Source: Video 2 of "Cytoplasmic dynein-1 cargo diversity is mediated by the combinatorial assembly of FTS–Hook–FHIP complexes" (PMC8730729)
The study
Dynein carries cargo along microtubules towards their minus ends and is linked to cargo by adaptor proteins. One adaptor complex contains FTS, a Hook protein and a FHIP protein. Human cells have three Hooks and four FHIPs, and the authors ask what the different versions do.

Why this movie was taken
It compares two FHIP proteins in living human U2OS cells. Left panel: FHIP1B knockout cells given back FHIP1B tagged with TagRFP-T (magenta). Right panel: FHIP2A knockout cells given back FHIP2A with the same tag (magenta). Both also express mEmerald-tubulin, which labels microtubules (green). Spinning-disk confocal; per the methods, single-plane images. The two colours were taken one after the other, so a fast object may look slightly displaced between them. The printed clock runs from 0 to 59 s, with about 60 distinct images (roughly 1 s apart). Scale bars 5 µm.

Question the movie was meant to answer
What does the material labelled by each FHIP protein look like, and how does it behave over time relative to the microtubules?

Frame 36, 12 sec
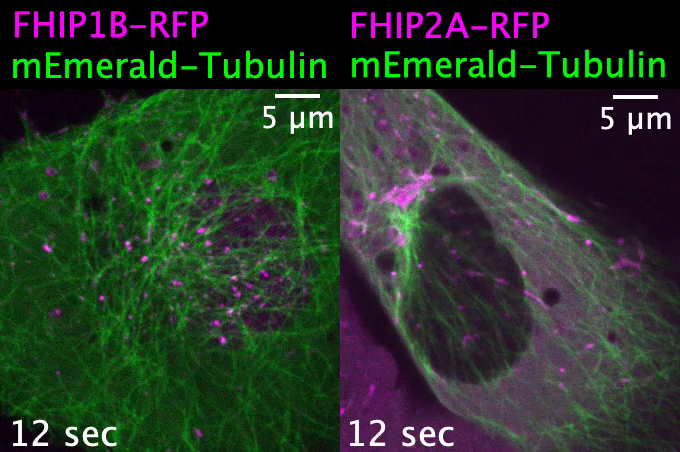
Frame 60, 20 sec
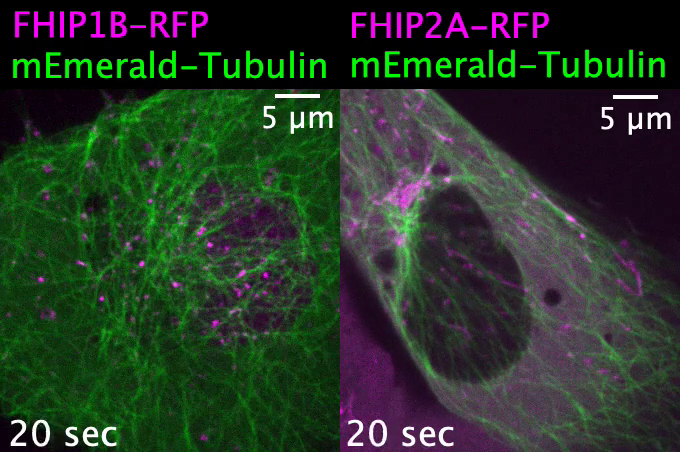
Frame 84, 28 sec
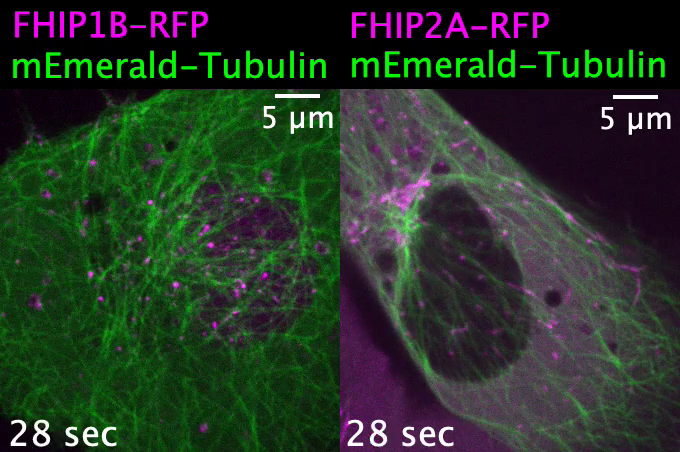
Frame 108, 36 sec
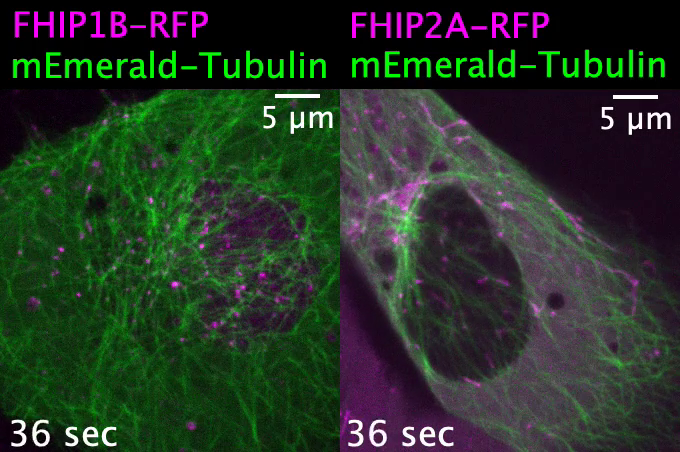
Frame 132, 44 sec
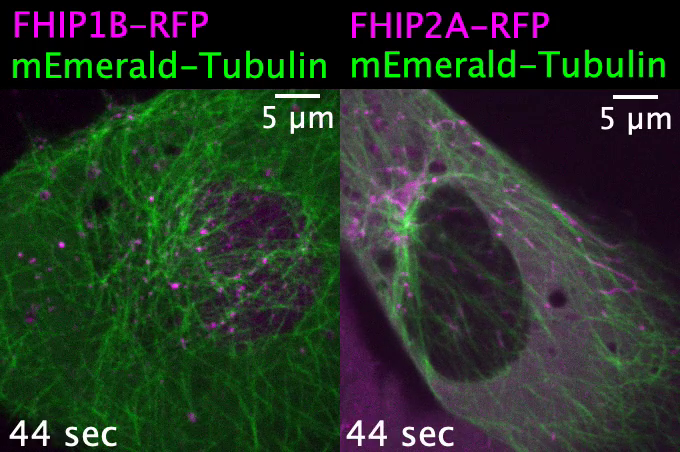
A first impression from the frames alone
The compact FHIP2A cluster opens out into curved tubules and puncta within a minute. Frames: a dense, solid FHIP2A patch at 12 s becomes progressively thinner, with projections by 28-36 s and separate curved tubules and puncta by 52-59 s. Established: Golgi and ERGIC membranes normally keep their overall form on this time scale, although tubular carriers exchange constantly. Inference: this may be a burst of membrane export, or FHIP2A leaving a sorting site. Slow focal drift is a serious alternative, because the microtubule aster stands out more sharply later.

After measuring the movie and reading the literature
FHIP2A patch beside nucleus thins into tubules
In one cell, a dense patch of the transport adaptor FHIP2A beside the nucleus loses about 40% of its signal in a minute beyond fading of the dye, while thin curved tubules are seen around it, but a single optical plane cannot tell real membrane rearrangement from material moving out of focus.

This is one patch in one cell, imaged in one plane; the z-stack that would settle its meaning does not exist here.

FHIP2A links dynein to membranes travelling between the ER and the Golgi. In this cell a dense FHIP2A patch of about 14 µm² lies beside the nucleus, just above the microtubule focus. The first reader saw it open into tubules and puncta. It does change: it is solid for about 24 s, then dims inside; a bright curved rim appears from about 36 s, and by 50-59 s an arc, a bright spot and fragments remain.

Fading of the dye explains only part. Three cytosol references retain 74-80% of their signal, while the patch, after correction, keeps 58-63% and its interior less than half. The surrounding ring has gained by the end, and the neighbourhood total ends at 87-95%, but it dips to 79-95% in mid-movie, so redistribution is possible rather than shown. The patch does not spread: its radius of gyration hardly moves, and tubules were attached from the start. FHIP2A spots elsewhere do not increase, so a burst of export is not supported.

Focus is the serious rival. Tubulin in the patch's box changes between 24 and 36 s, when about half of the loss occurs. The aster sharpens and vacuole outlines shift in the tubulin channel. A second FHIP2A cluster about 5 µm away brightens late. Against a field-wide slide, fine tubulin contrast stays within about 13%, patch-box tubulin holds a plateau after 36 s while FHIP2A goes on changing, and the second cluster keeps its pattern, correlation 0.85. The patch alone moving in z would pass all these tests.

In five other movies I found no repeat, but none of their five FHIP2A cells has such a patch. Uncorrected, this patch keeps 40% of its signal in a minute, Rab1A clusters 72-95%, two FHIP2A clusters of Video 11 88% and 46%, and a loose tubule group in Video 1 29% in 30 s. The patch is therefore less stable than the Rab1A clusters, but within the range of FHIP2A structures.

The paper shows perinuclear FHIP2A and motile tubules, including an 8 s montage from this experiment, but I found no account of a patch changing. A Rab1-positive tubular meshwork around the centrosome that exchanges tubules with the Golgi is established, as are long Rab1 tubules gathering there, and Rab1 binds FHIP2A on membranes. Ordinary remodelling of that compartment is my leading reading, at about 50%; local focus change has about 38%.

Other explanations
1) The patch leaves the plane, or the plane slides through a thick patch: about 38%. For: aster, vacuole and patch-box tubulin changes, part of them at 24-36 s when the loss is steep; second cluster brightens late; neighbourhood total dips. Against: fine tubulin contrast nearly stable, tubulin plateau after 36 s, second cluster pattern kept. A z movement of the patch alone passes every test.
2) FHIP2A unbinding from an unchanged membrane: about 8%. For: the interior dims in place. Against: shape changes, and the second cluster does not dim. Needs a second membrane marker.
3) Bleaching, saturation or display alone: about 4%. Cytosol falls 20-26% but the interior falls by over half after correction. Faster bleaching of a slowly exchanging bound pool could contribute (FHIP2A region sums fall 55% in Video 1 and 41% in Video 7, uncorrected), but the second cluster argues against it.
4) Phototoxic response: untestable; included in the first explanation.

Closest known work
Nearest: PMC6182704 (passages opened), review. GFP-Rab1 spinning-disk imaging in NRK cells shows a pericentrosomal tubular meshwork exchanging tubules and globules with the Golgi ribbon and periphery. Same: place, probable membrane, seconds time scale. Differs: Rab1, not FHIP2A; its separation from the Golgi is tied to centrosome movement. Left as new: one dense FHIP2A patch thinning within a minute, if it is not focus.
PMC8750537 (passages opened): long RAB1/GM130 tubules around the centrosome, increased by Arp2/3 inhibition; HeLa, 10-30 min.
PMC12772502 (passages opened): Rab1 binds FHIP2A only in the presence of membranes; no dispersal reported in the passages read.
PMC8730729 (source, opened). PMC4834429, PMC7390636, PMC7996754: search listings only, not opened.

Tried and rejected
Global bleaching as the whole cause: rejected with three references. Saturation: under 2% of pixels, early only. Lateral drift: small. Whole-field defocus: tubulin contrast nearly stable. Repeated or spliced frames: each image is shown about three times, nothing else odd. Outward spreading: radius of gyration nearly constant, dropped. Fixed-threshold spot count halved, a bleaching and threshold effect, not used. Connected-component and solidity measures gave no clean trend. Earlier wording that brightest pixels persist, that the second cluster is unchanged and that Rab1A clusters keep at least 80% was narrowed after checking checks.

